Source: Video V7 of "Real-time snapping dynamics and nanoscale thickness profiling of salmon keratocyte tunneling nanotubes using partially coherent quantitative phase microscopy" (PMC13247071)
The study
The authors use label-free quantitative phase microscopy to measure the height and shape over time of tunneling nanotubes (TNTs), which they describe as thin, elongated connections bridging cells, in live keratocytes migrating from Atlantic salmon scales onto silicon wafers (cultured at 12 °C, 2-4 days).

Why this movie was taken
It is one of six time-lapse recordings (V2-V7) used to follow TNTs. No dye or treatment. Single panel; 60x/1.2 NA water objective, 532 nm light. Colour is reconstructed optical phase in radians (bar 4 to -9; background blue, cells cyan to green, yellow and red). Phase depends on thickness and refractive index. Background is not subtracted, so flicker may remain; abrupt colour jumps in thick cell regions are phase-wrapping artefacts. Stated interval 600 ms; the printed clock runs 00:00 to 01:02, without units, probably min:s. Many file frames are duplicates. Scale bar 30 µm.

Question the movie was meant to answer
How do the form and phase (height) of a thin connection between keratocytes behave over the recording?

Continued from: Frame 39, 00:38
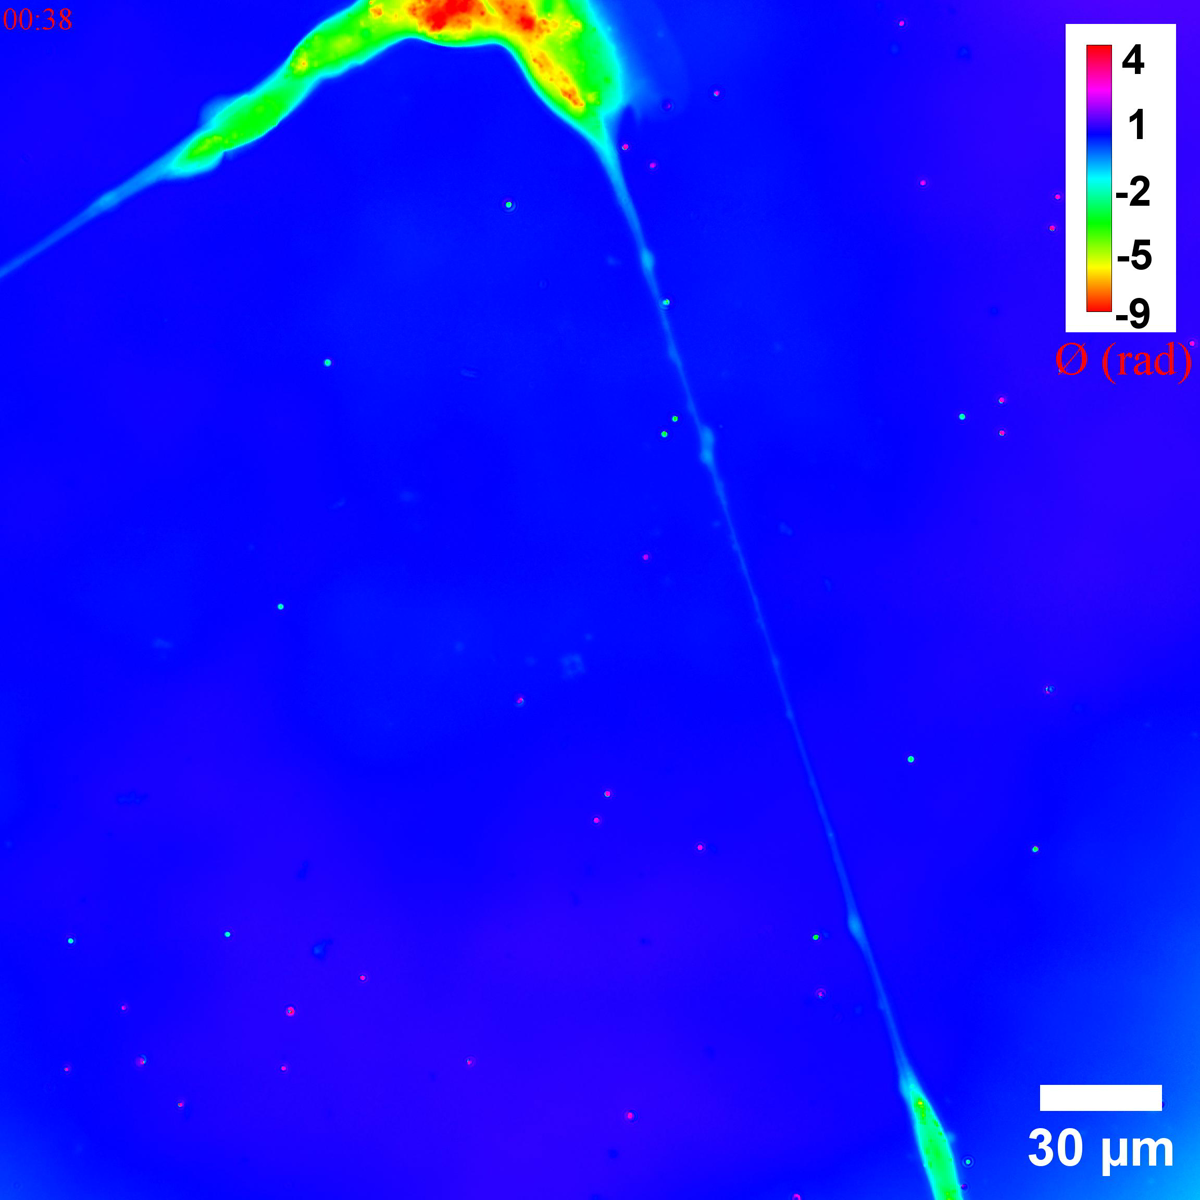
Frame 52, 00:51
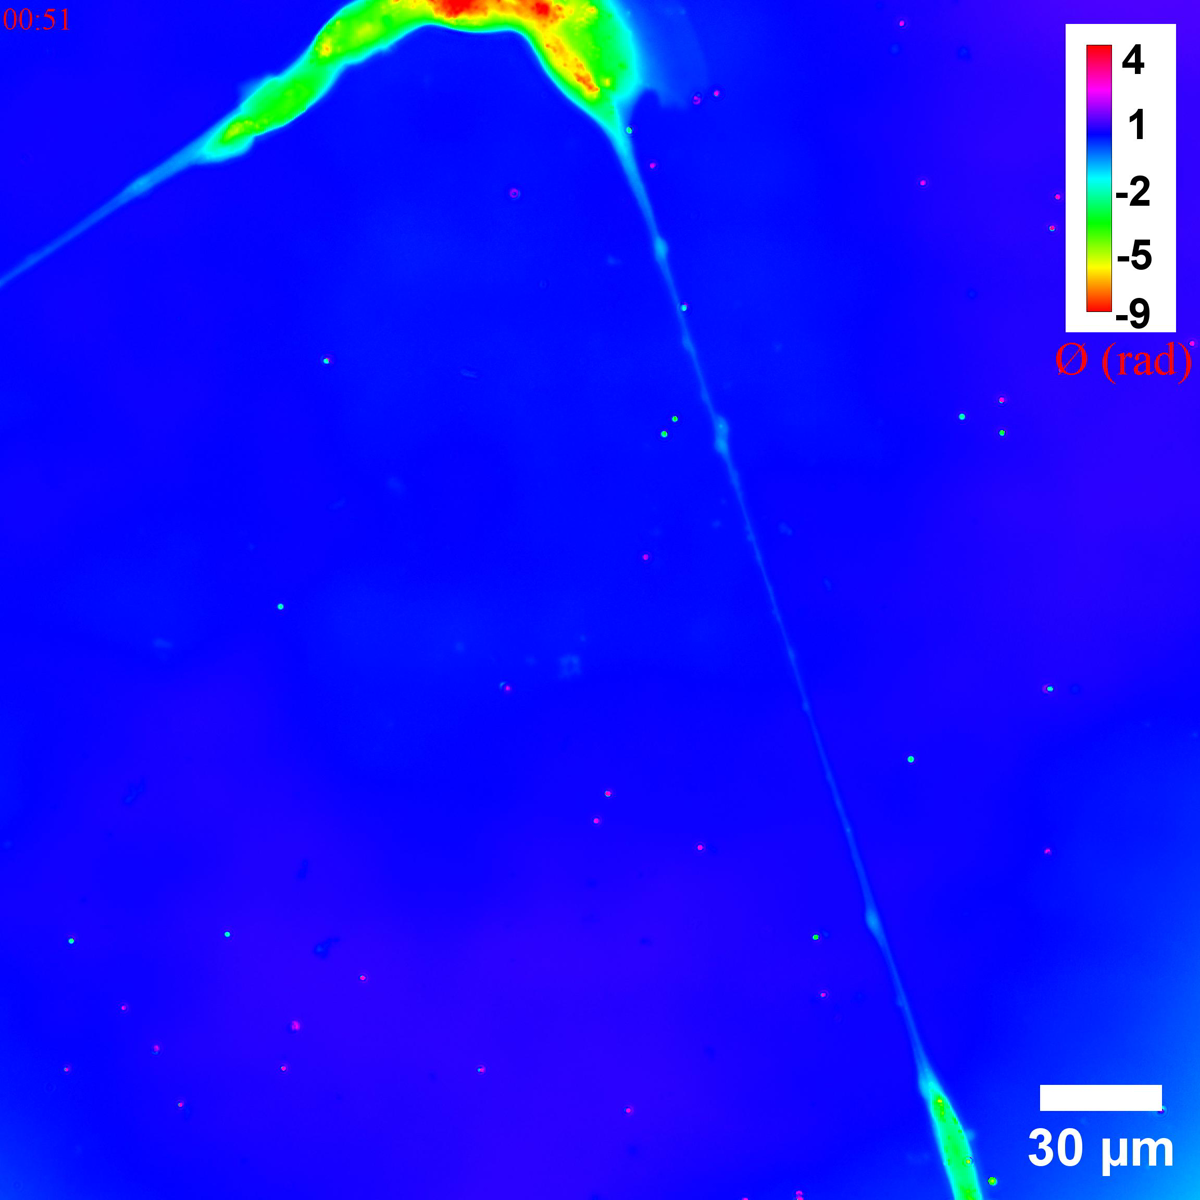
The upper cell keeps drawing in its side arm while the bridge yields by stretching. The thick outer part of the arm comes about 4.5 µm closer to the cell body, and the narrower neck about 3 µm closer. The two thickest parts of the arm stay nearly the same distance apart, so the shortening lies mainly between them and the body, probably through actomyosin contraction. The thin process beyond follows and stays stretched behind.

The swellings near the two cells end about 2.4 µm farther apart, bringing the gain to 8 µm, or almost 5%. The upper end pulls nearly 2 µm away and the lower end a further 0.4 µm. The body gains a little under 1 µm on the upper swelling, so the tapered root is lengthening too. The swellings keep their order with no cargo travel. Slight thinning now appears: phase falls by about 5% in the stretch just below the clearest bead and similarly near the upper root, while the swellings keep theirs, so loss of focus is unlikely.

The thin sheet stays ahead of the body, its edge gaining perhaps 2 µm on it while its lower lobe is drawn in. A leading lamellipodium opposite a retracting arm fits crawling of the upper cell.

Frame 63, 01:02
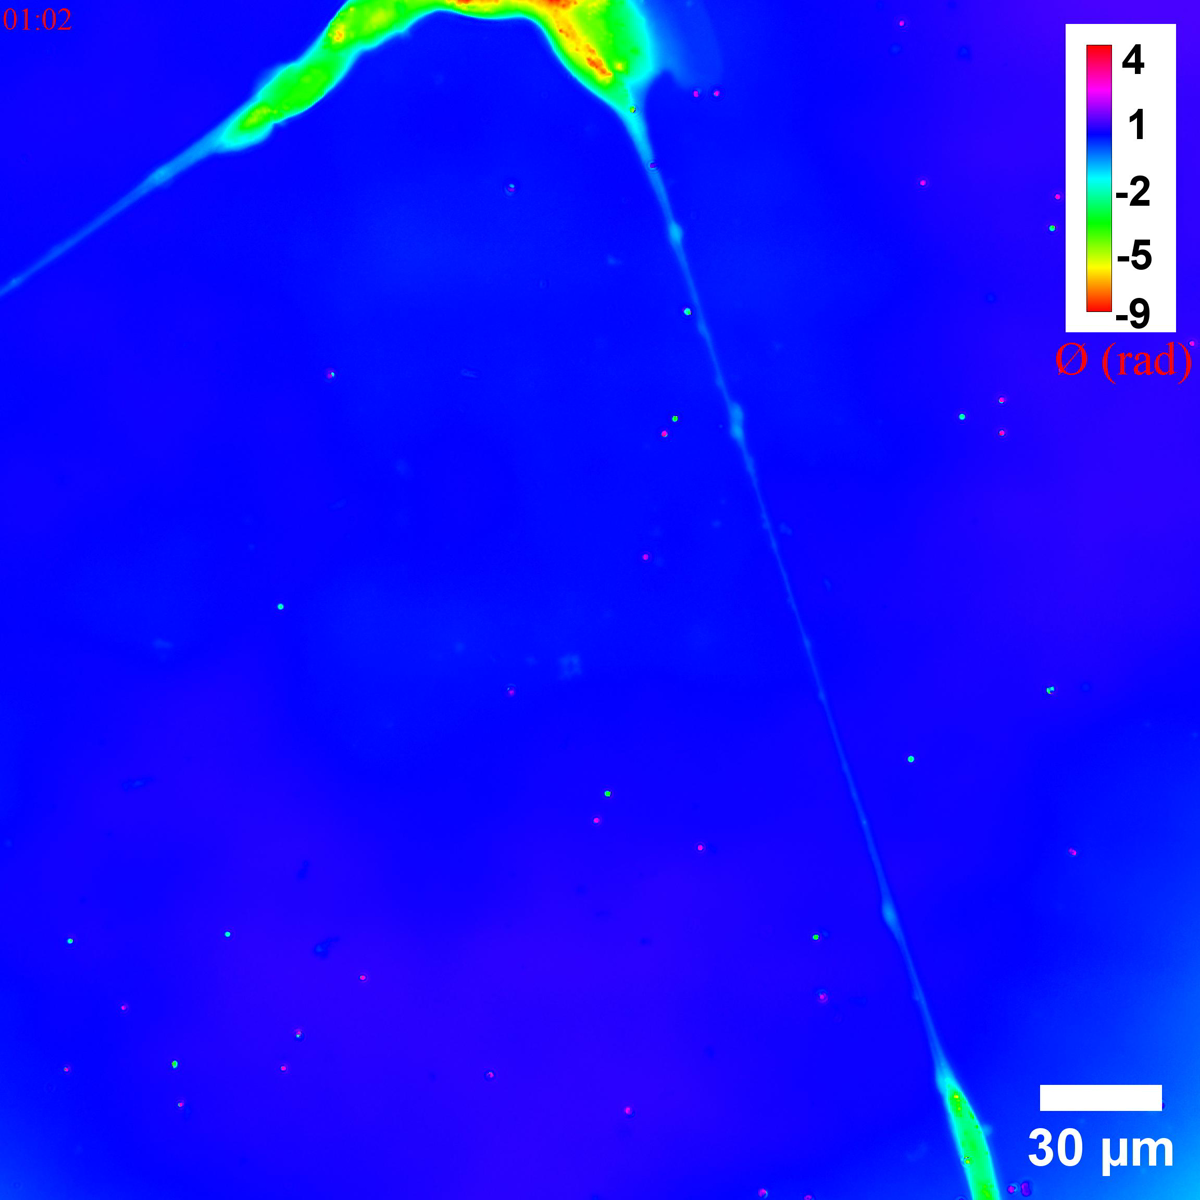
The upper cell keeps hauling on the bridge, which goes on lengthening without breaking. The upper swelling moves about 2.5 µm away along the strand and the lower one follows by only 0.7 µm, so they end about 1.8 µm farther apart. The lower cell's end hardly moves along that line, so its tapered root is drawn out as well. The total gain is close to 10 µm, near 6%, or 0.16 µm/s on average by the clock. It is not shared evenly: the upper third has lengthened by 3%, two thin stretches below the clearest bead by about 8 and 12%, and the short piece between them hardly at all. The strand thus yields in patches. No bead travels as cargo; a bright particle against the bridge below the upper swelling is one from the medium that the bridge has swept over.

The arm shortens by only about 1 µm more, so its retraction has slowed. The thin sheet travels with the body without clearly extending farther.

Phase is now about 7% lower than at the start just below the clearest bead and about 10% lower near the upper root, while the swellings keep theirs. The lowest parts of the strand show no loss despite stretching, so material is probably being redistributed or drawn in from the lower cell. Both cells still move sideways by about 4.5 µm, past specks that stay fixed.

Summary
Two keratocytes, or small cell groups, stay joined by a tether more than 200 µm long that appears to bear load and yields without breaking. At 00:00 it is already taut, with many swellings along it. The swellings nearest the two cells separate steadily, by about 2 µm at 00:14, 4.6 µm at 00:30 and close to 10 µm, or 6%, at 01:02. The stretch is patchy: the upper third gains 3%, while two thin stretches below the middle bead gain about 8 and 12%. No cargo visibly travels.

The pull changes ends. Until 00:30 the lower cell moves away along the tether while the upper cell moves across it; from 00:30 the upper cell does most of the pulling. The side arm shortens by about 14 µm relative to the body, fastest from 00:22 to 00:51, probably through actomyosin contraction, and a probable lamellipodium leads on the opposite side. Both cells also move sideways by about 23 µm. About 25 specks stay fixed and particles suspended in the medium do not travel with the cells, so this is most likely real migration in step, not stage drift.

The recording continues to 04:15, beyond the notes. The tether stays unbroken, and by 03:19 its end swellings are 35 µm, or 21%, farther apart. The file advances one frame per clock unit, so if frames are 600 ms apart, all rates per second rise by about two thirds.

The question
For form, the answer is clear: the connection stays continuous, almost straight and beaded while it lengthens by 6% in the first minute (00:00, 00:38, 01:02) and by 21% by 03:19. It neither branches nor breaks, and its main swellings do not merge.

For height, the answer is a small, local fall. Against the local background, phase is steady until about 00:30. By 01:02 it is down 7% just below the middle bead and 10% near the upper root, but not in the lowest stretches. By 03:19 the stretch below the middle bead has lengthened by 28% and lost about 30% of its phase. The swellings keep theirs, so defocus is an unlikely cause. This loss exceeds the 12% expected from stretch at constant volume, so material has probably moved out of that part; a change in density could also contribute. The frames do not show whether the bridge is open-ended, so they do not establish it as a TNT by function.

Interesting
1. The strand stretches unevenly: stiff pieces sit beside pieces that yield, and one that yields thins while another hardly does in the first minute. Stiffness, cytoskeletal content or membrane supply may vary along it. I am fairly sure of the pattern and unsure of the cause. Photobleached marks on labelled membrane and F-actin would show which component yields.

2. The tether sweeps sideways by more than 20 µm, passing fixed specks without bending, and keeps its angle. It is probably suspended above the wafer. Both cells move at about 0.4 µm/s by the clock, above the 0.05-0.25 µm/s reported for single fish keratocytes (PMC10449835), perhaps as parts of a larger connected group. A wider field would test the grouping, and axial sectioning the suspension.

3. The side arm's thick part withdraws while a thin process remains stretched behind it (00:22 to 01:02). By 03:19 this process crosses the field as a second long, thin, beaded strand, so a trailing tail can come to resemble the tether. Its far end is out of view, and whether it joins another cell is a guess. Imaging that end, with and without blebbistatin, would test it.

